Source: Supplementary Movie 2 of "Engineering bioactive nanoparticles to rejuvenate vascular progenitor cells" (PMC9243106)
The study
The authors attach drug-loaded lipid nanoparticles to the surface of human endothelial colony-forming cells (ECFCs, vascular progenitors grown from umbilical cord blood) from normal pregnancies or pregnancies with gestational diabetes (GDM), and test what this does to the cells' behaviour in culture and in mice. The drug, SB-431542, inhibits TGF-β signalling.

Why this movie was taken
It is one of four wound healing movies (normal or GDM cells, each with vehicle or drug nanoparticles). This one shows normal ECFCs carrying SB-431542 nanoparticles. A cell-free gap separates two areas of the cell layer at the start. Single panel, time-lapse brightfield, a tall narrow field with black borders at the sides. The nanoparticles were made with the red-orange dye Dil; orange-red colour is visible over the image, but the paper does not say what it reports in this movie. Clock at top right, apparently hours:minutes, 0:00 to about 14:00. Scale bar at bottom right; its label is not readable here (the matching figure uses 1 mm).

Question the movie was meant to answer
How do normal ECFCs carrying drug-loaded nanoparticles behave around the gap over time, for comparison with the other three conditions?

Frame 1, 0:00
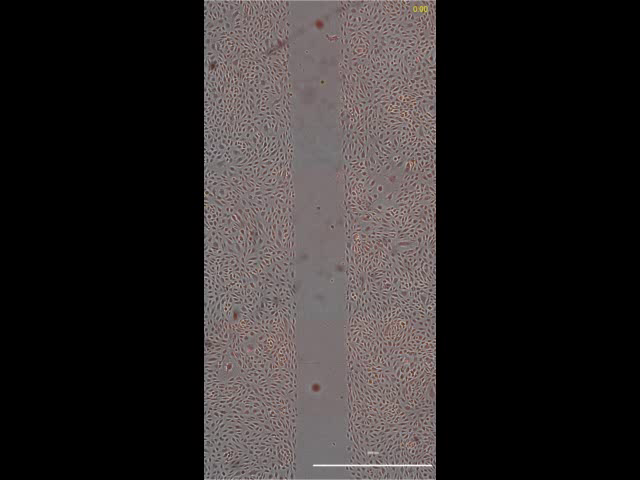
The system is a monolayer of normal ECFCs, endothelial progenitors that form a crowded cobblestone-like sheet. Once confluent, such cells normally hold one another in place through VE-cadherin junctions and contact inhibition. Cells bordering free space lack neighbours on one side, so in other endothelial cultures they extend Rac- and actin-driven lamellipodia and pull followers along, with division adding cells more slowly.

These ECFCs carry nanoparticles loaded with SB-431542, which blocks the kinase of ALK5 (and of ALK4 and ALK7), and so Smad2/3 signalling, while largely sparing ALK1. In other endothelial work, ALK5 signalling often restrains migration and growth, so releasing the drug at the carrier cell's own surface might favour closure. This movie alone cannot show that without the vehicle control.

At 0:00 the system is poised but has not yet responded. Two dense sheets of short, spindle to polygonal cells face a cell-free strip, roughly 0.4 mm wide if the bar is 1 mm. The margins are fairly straight, many border cells lie lengthwise along them, and no protrusions into the gap are resolved. That suggests the cells grew against a removable barrier, though this is a guess. A few rounded cells could be dividing or detaching. The patchy dye-like signal within the sheets may mark Dil-labelled particles, but its source is unconfirmed.

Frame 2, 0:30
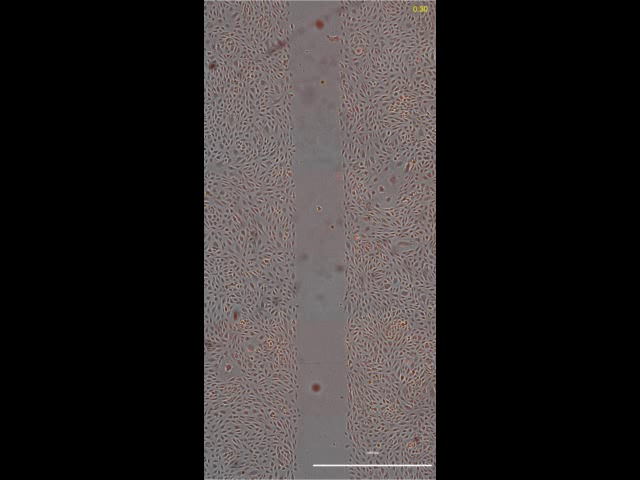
The sheet has only begun to respond. Border ECFCs have barely advanced, and the strip is still open along its full length at close to its starting width. On the margin seen close up, a few leading cells sit slightly farther out, by about a cell width at most, and the edge is a little looser and less even. This fits early edge spreading, probably Rac- and actin-driven, though lamellipodia are not resolved and most border cells still lie lengthwise.

Behind the edge, cells shift and reorient among their neighbours, including around the sparse patch of large, flat cells, without a clear common direction. So the layer is motile even where crowded, but polarity toward the gap has not visibly spread inward. One interior cell has newly rounded up, perhaps entering mitosis, while another has stayed round. Half an hour is too short for division to fill space, and no drug effect can be inferred yet.

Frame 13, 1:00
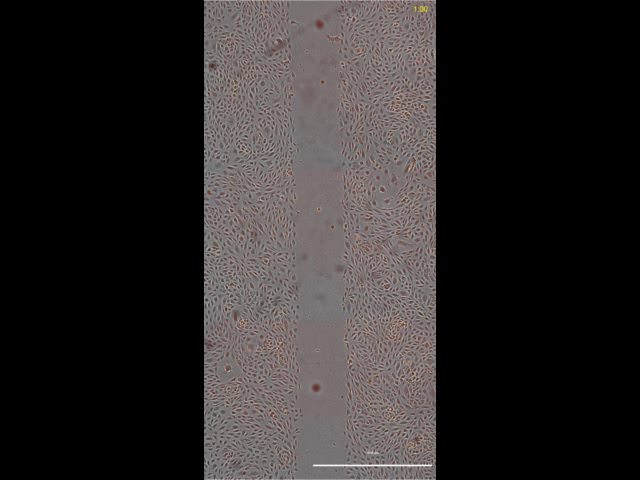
The ECFC sheet is already advancing, as well as loosening at its border. Over the first hour the gap has narrowed from about 0.40 to 0.37 mm if the bar is 1 mm, roughly 15 µm/h per margin, so no clear lag precedes movement, although the strip is still open along its whole length. A few border cells on the margin opposite the close-up now project about a cell width into free space, while their neighbours stay in line. This uneven start suggests that individual edge cells are gaining polarity and adhesion to the bare surface before followers are drawn along, though lamellipodia are still not resolved.

Behind the edge, cells keep exchanging positions, and small cells shift around the large, flat ones without a shared heading, so guidance from the edge has probably not reached far inward. An interior cell that was rounded at 0:30 has been replaced by two small bodies lying side by side in the same place, which fits a division, so the cells are cycling while they migrate. A bright, rounded cell now sits at the margin, perhaps in mitosis or loosely attached. No drug effect can be inferred from this pace.

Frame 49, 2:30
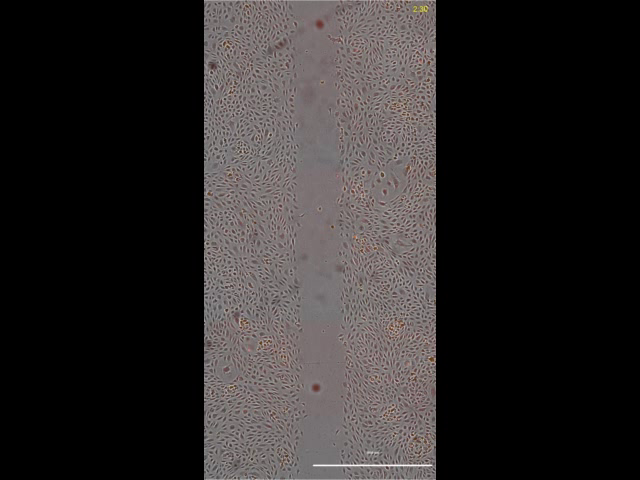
The ECFC sheet keeps up a slow, steady advance. Both margins have moved in, and the gap has narrowed from about 0.37 mm at 1:00 to roughly 0.34 mm if the bar is 1 mm, about 10 µm/h per margin, but it remains open along its whole length. One elongated border cell has pulled out a cell length or so ahead of its neighbours and now looks separate. It was still on the margin at 1:30 and only starting to leave at 2:00, so its escape is recent. It probably gained traction on bare surface while weakening its junctions; most others still advance as a ragged front. Division is unlikely to account for this much edge movement in 90 minutes.

Behind the front, the sheet stays crowded, cells turn without a shared heading, and compact, bright-edged clusters like those already present at the start persist. Around the large, flat cells, small neighbours stream along the patch's rim rather than toward the gap. One cell within the patch and another beside it have rounded up, either entering mitosis or detaching. The rounded margin cell seen at 1:00 no longer stands out, its fate unclear.

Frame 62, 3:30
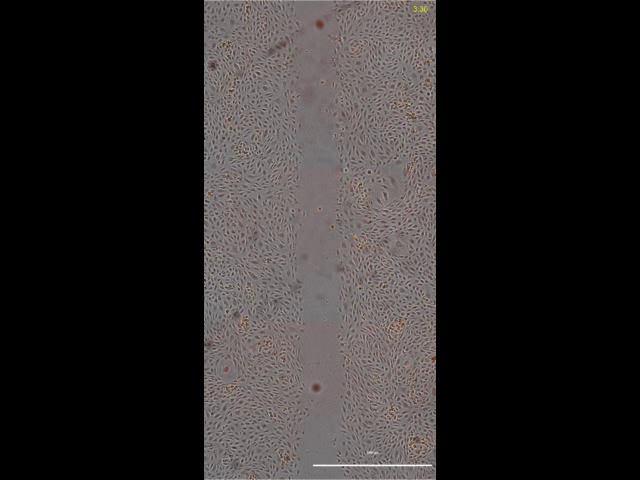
Both ECFC fronts keep creeping inward, and the open strip has narrowed to roughly 0.3 mm if the bar is 1 mm, though no bridge has formed. Most border cells move with followers close behind, so this is still mainly collective crawling. The cell ahead of the close-up margin has crawled on by about 30 µm in the hour, roughly twice the pace of the front, so it is a live, motile cell; its fading contrast by 3:30 probably means that it has flattened. A bright, compact cluster on that margin also loosens toward the free space.

Behind this front, many cells have become longer and lie in shared streams, often parallel or oblique to the edge, while deeper cells circle in a whorl. Neighbours are therefore aligning locally, probably through crowding and junctional coupling, rather than all polarising toward the gap.

Among the large, flat cells, the cell that rounded up by 2:30 is still round at 3:00 but gone by 3:30, when several small cells lie at its site, which fits division although its daughters cannot be singled out. The rounded cell seen at 3:30 is a different one: a flat cell lay in that place half an hour before. Another rounded cell has appeared near the margin, perhaps in mitosis.

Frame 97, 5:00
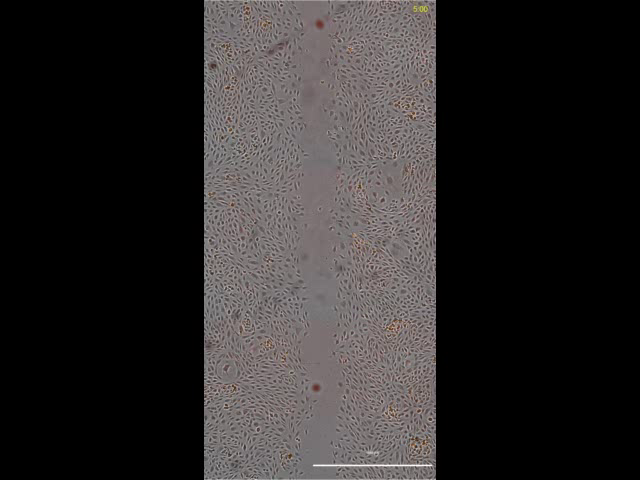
Both ECFC fronts have kept advancing, and the gap is down to roughly 0.25 mm if the bar is 1 mm, with no bridge yet. The outer few rows are now more widely spaced than the crowded sheet behind. Border cells are therefore probably crawling out faster than followers fill in, spreading into the freed space and relaxing crowding without fully breaking away. On the close-up margin, a small bright-edged group leads, while other stretches lag. Two compact bodies lie ahead of this margin. One has stayed in exactly the same place since 0:00 and is probably a dead cell or debris. The other is the cell that left the margin after 1:30; it changes shape but has gained only about 10-15 µm since 3:30, so the front is closing on it, and a cell without neighbours behind it does not keep a lasting lead here.

Beside the large, flat cells, the rounded cell seen at 3:30 gave way by 4:00 to two small adjacent cells in the same place, suggesting division. Such scattered divisions add cells, while crawling remains the likelier mover of the edge itself. Small neighbours still curve around the flat patch, so local alignment persists inside the sheet.

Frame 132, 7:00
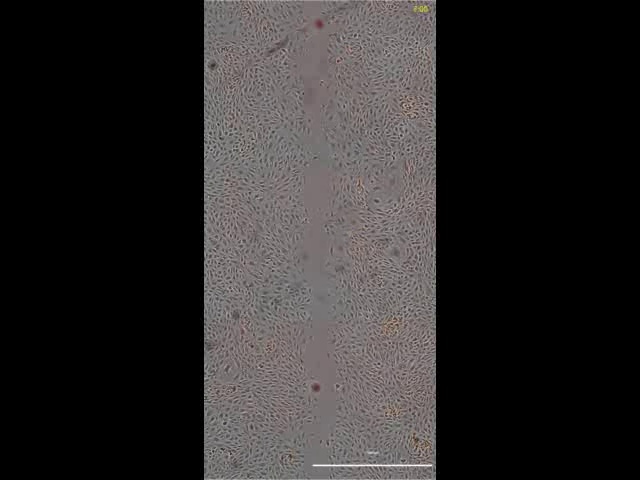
The ECFC fronts continue to close the gap at about the same pace, narrowing it from about 0.25 to 0.2 mm over two hours if the bar is 1 mm. That is roughly 10-15 µm/h per margin, with no sign of stalling. Border cells remain loosely spaced, with followers close behind, so collective crawling still seems to dominate. A few small cells sit ahead of the fronts, but none bridges the gap.

Within the large, flat patch, a cell that was already present rounds up by about 6:00, and by 6:30 two small bodies lie side by side in its place. That sequence suggests division, so cells here still cycle while the layer migrates. Small neighbours keep curving around the patch without overrunning it.

The dye-like patches look weaker at 7:00, but image contrast falls everywhere at once, so this is not evidence that the cells lost particles. Any drug effect still needs the vehicle comparison.

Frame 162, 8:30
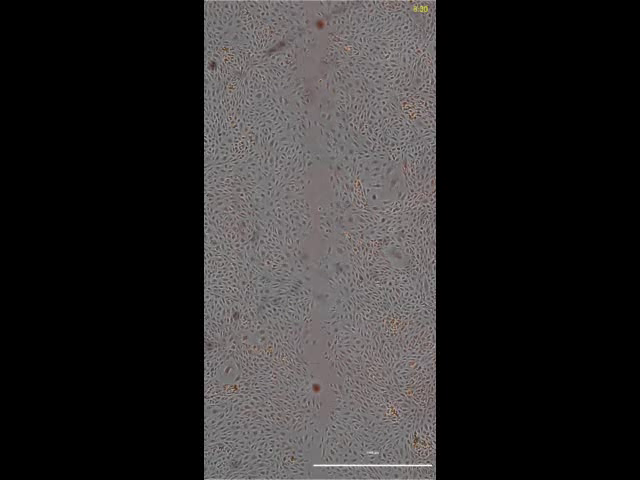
The ECFC fronts keep closing the gap without a burst or stall, and it now averages roughly 0.16-0.19 mm if the bar is 1 mm, still about 10-15 µm/h per margin. Closure is becoming uneven. In the upper part of the strip, single cells from both margins have lined up across a narrow waist by 8:00, and by 8:30 only about a cell body or less separates them, making this the first near-contact between the sheets. The lower end is also nearly crossed, while the middle stays clearly open. Local differences in spacing and traction probably set this; contact cannot be proved because the thin cell edges are not resolved. The outer rows remain looser than the interior, so spreading and crawling still look like the main movers of the front.

At 8:00 several border cells on both margins are rounded up, and by 8:30 they are not; the one beside the upper waist gives way to two elongated cells, fitting division close to the edge. The small body in the middle of the gap that nearby cells now approach has lain there since 0:00, so it is probably debris or a dead cell rather than a migrating leader.

The large, flat cells persist, with small neighbours still curving around them. Dye-like clusters stand out again at similar sites, supporting the earlier caution that their dimming was not particle loss.

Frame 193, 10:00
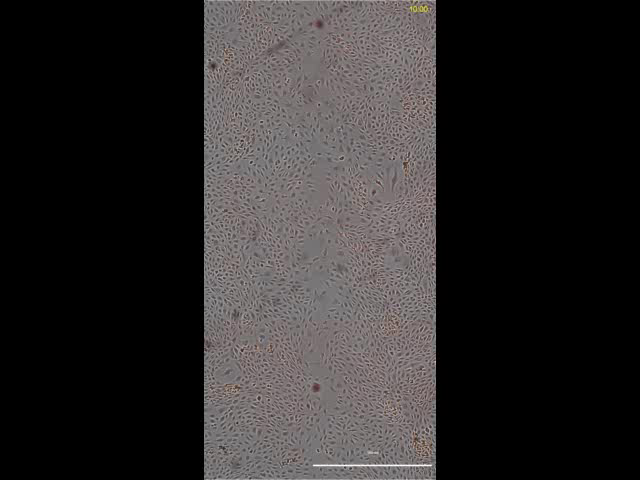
The ECFC fronts are moving from first contact to several bridges. By 9:00 the chain of cells across the waist in the upper part of the strip is denser and made of cells from both sides, so the two sheets apparently meet there first. By 10:00 a second crossing has formed in the middle stretch that was clearly open at 8:30, where drawn-out cells lie lengthwise across the strip from one sheet to the other. Cell-free pockets remain between and below these bridges, the widest still roughly 0.15-0.2 mm if the bar is 1 mm, and the lower end is almost filled. Closure therefore proceeds by local bridging that divides the strip, with no sign of a stall. Meeting cells would probably begin forming VE-cadherin contacts and slow down, but junctions are not resolved and the bridges are still sparse.

More rounded, bright-edged cells stand out at 10:00, in the sheet and near the gap. Some may be in mitosis, though sharper contrast at this time could exaggerate the number. One beside the large, flat cells was round at 9:00, and by 9:30 small bodies lie side by side in its place, fitting division. Some cells in that patch now look drawn out lengthwise, probably respreading as their neighbours move.

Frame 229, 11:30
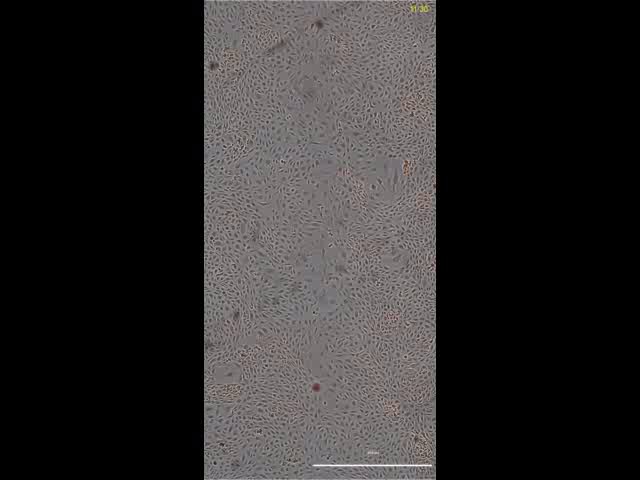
The ECFC fronts are shifting from isolated contacts to broad merging, and the strip is sealing from both ends toward its middle. By 10:30-11:00 cells fill the lower end almost as continuously as the sheet beside it, and at the upper end the two margins are hard to tell apart, with cells from both sides scattered across much of the former gap. Cell-free pockets persist mainly in the middle, around the crossing that formed by 10:00 and just below it, mostly around 0.1 mm wide and somewhat more in places if the bar is 1 mm. Low contrast at 11:30 may hide flat cells, so their exact size is uncertain.

The merged zone remains sparser than the older sheet, suggesting that cells bridge by spreading and crawling before density recovers. Junction formation and further divisions would probably complete the seal, but junctions are not resolved here.

A rounded cell near the gap at 10:00 is no longer evident in place by 10:30, consistent with division or respreading. The large, flat cells hold their patch, some still drawn out lengthwise, while small neighbours curve around them. Closure therefore advances without this interior patch being overrun.

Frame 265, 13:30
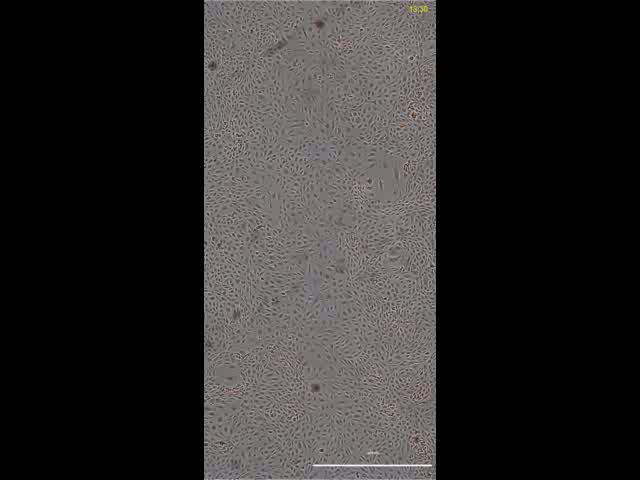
The ECFC sheets have moved from merging to filling in, and the wound is now nearly closed. By 12:00, scattered cells lie along much of the former strip, including the middle stretch that was still open at 11:30. By 13:30 the two fronts can no longer be traced as separate margins. The few empty-looking patches left along the midline may be small gaps or very flat, low-contrast cells, so a complete seal cannot be confirmed.

The former gap still looks sparser than the older sheet, as expected if the edge moved in by crawling and spreading. The sheet further back, however, is about as dense as at the start, so the cells now in the strip were not simply drawn out of it; divisions have probably replaced those that moved forward. As free edge disappears, new contacts would probably restrain protrusion, but junctions and slowing are not resolved.

The rounded body in the upper merged zone stays round throughout the interval because it is the one that lay in the gap from 0:00; cells have now closed around it, so it is probably a dead or loosely attached cell rather than one in mitosis. The compact, bright-edged clusters largely persist, as does the large, flat patch. Whether the drug sped closure depends on the vehicle movie.

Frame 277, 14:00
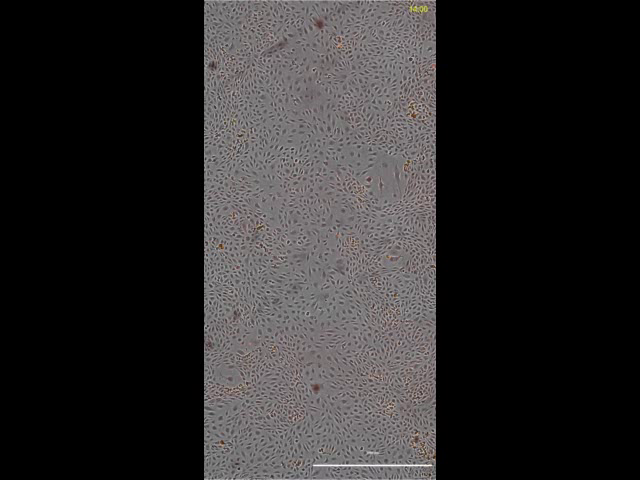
The ECFC layer is now essentially continuous across the former wound. Separate cells are visible along the whole former strip, including most midline patches that looked empty at 13:30, so those were mainly flat cells hidden by low contrast rather than cells arriving in half an hour. Small gaps or immature junctions cannot be excluded.

Cells in the refilled strip remain broader and more widely spaced, at roughly three quarters of the sheet's density, so they crossed the gap by crawling and spreading and density has still to recover. The interior sheet has not thinned, and the visible area now holds about a fifth more countable cells than at 0:00. With no net drift found from the interior toward the gap through the first eight hours, proliferation is the likely source of most of the added cells, although the counts are approximate. A rounded, bright-edged cell has appeared near the lower midline, perhaps in mitosis; no daughters are visible. New VE-cadherin contacts would probably now damp protrusion, but this interval is too short to show slowing.

The large, flat patch persists without being overrun. Dye-like signal stands out mostly in crowded clusters, as before, and its sharper look comes with the clearer image, so it does not show particle uptake or release. This movie shows near-complete closure in about 14 hours, but the drug's contribution needs the vehicle control.

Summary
Normal ECFCs carrying SB-431542 nanoparticles closed a cell-free strip by crawling inward as coupled sheets, while the cell number behind them was kept up, probably by division. At 0:00, two crowded layers faced a gap of about 0.4 mm (assuming a 1 mm bar). Border cells, freed from neighbours on one side, began to advance within the first half hour, probably by Rac- and actin-driven protrusion, though lamellipodia were not resolved. The fronts moved steadily at roughly 10-15 µm/h per margin, with no start-up lag, narrowing the gap to about 0.34 mm by 2:30 and 0.2-0.23 mm by 7:00. Followers stayed close while the outer rows spread apart. Cells first lined up across a waist in the upper strip at 8:00-9:00, a second bridge formed in the middle by 10:00, the strip then sealed from both ends, and by 13:30-14:00 separate margins were gone. The refilled strip reached roughly three quarters of the sheet's density, but the interior sheet did not thin and the field gained about a fifth more countable cells. Several rounded cells were replaced by pairs, so division probably supplied most of the added cells while crawling moved the edge. New VE-cadherin contacts probably restrain protrusion after merging, but this movie cannot show them.

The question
Normal ECFCs carrying drug-loaded nanoparticles remain motile and close the gap almost completely within about 14 hours. Both fronts advance together from the start, then join by local bridges; tiny gaps cannot be excluded at the end. In the companion vehicle movie of normal ECFCs, measured the same way, the fronts move at practically the same pace (about 13-14 against 13 µm/h per margin over 10 hours) and the gap also nearly closes, so this pair gives no sign that the drug speeds or slows normal cells. In the two GDM movies the fronts are slower (about 8 µm/h with vehicle, 10 µm/h with drug), and strips averaging about 0.18 and 0.15 mm are still open at 14:00. That fits a migration deficit in GDM cells and perhaps a partial benefit of the drug there. In irradiated HUVECs, SB-431542 likewise relieved a migration defect (PMC2884035). These are single fields with slightly different starting widths, so replicates are needed before any drug effect is claimed.

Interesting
1. Large, flat cells persist as a patch, and small neighbours curve around it. They could be senescent or less proliferative ECFCs, although probable divisions inside or beside the patch (by 4:00, 6:30 and 9:30) argue against uniform senescence. The vehicle movie also has such a patch, so the drug is not needed for it. The patch is clear; its identity is uncertain. Test with SA-β-gal, p16, EdU and CD31 staining.

2. Compact, bright-edged clusters are present away from the gap from 0:00 and persist, and dye-like signal often coincides with them. They could be crowded domains, or places where particle load alters adhesion. Similar clusters occur in the vehicle movie, which argues against a drug effect but not a particle effect. Fixed dust-like spots carry a similar tint, so the signal need not all be Dil. Test with separate Dil fluorescence, VE-cadherin staining and particle-free cells.

3. Interior cells stream and whorl without all heading toward the gap. Through the first eight hours, average motion toward the gap is found only within about 0.25 mm of the starting margins and is close to zero deeper in. Guidance may reach only the outer rows, with crowding aligning the rest. I am moderately sure, because the half-hour steps are coarse. Test with finer time steps, VE-cadherin blockade and mitotic inhibition to separate crawling from growth.

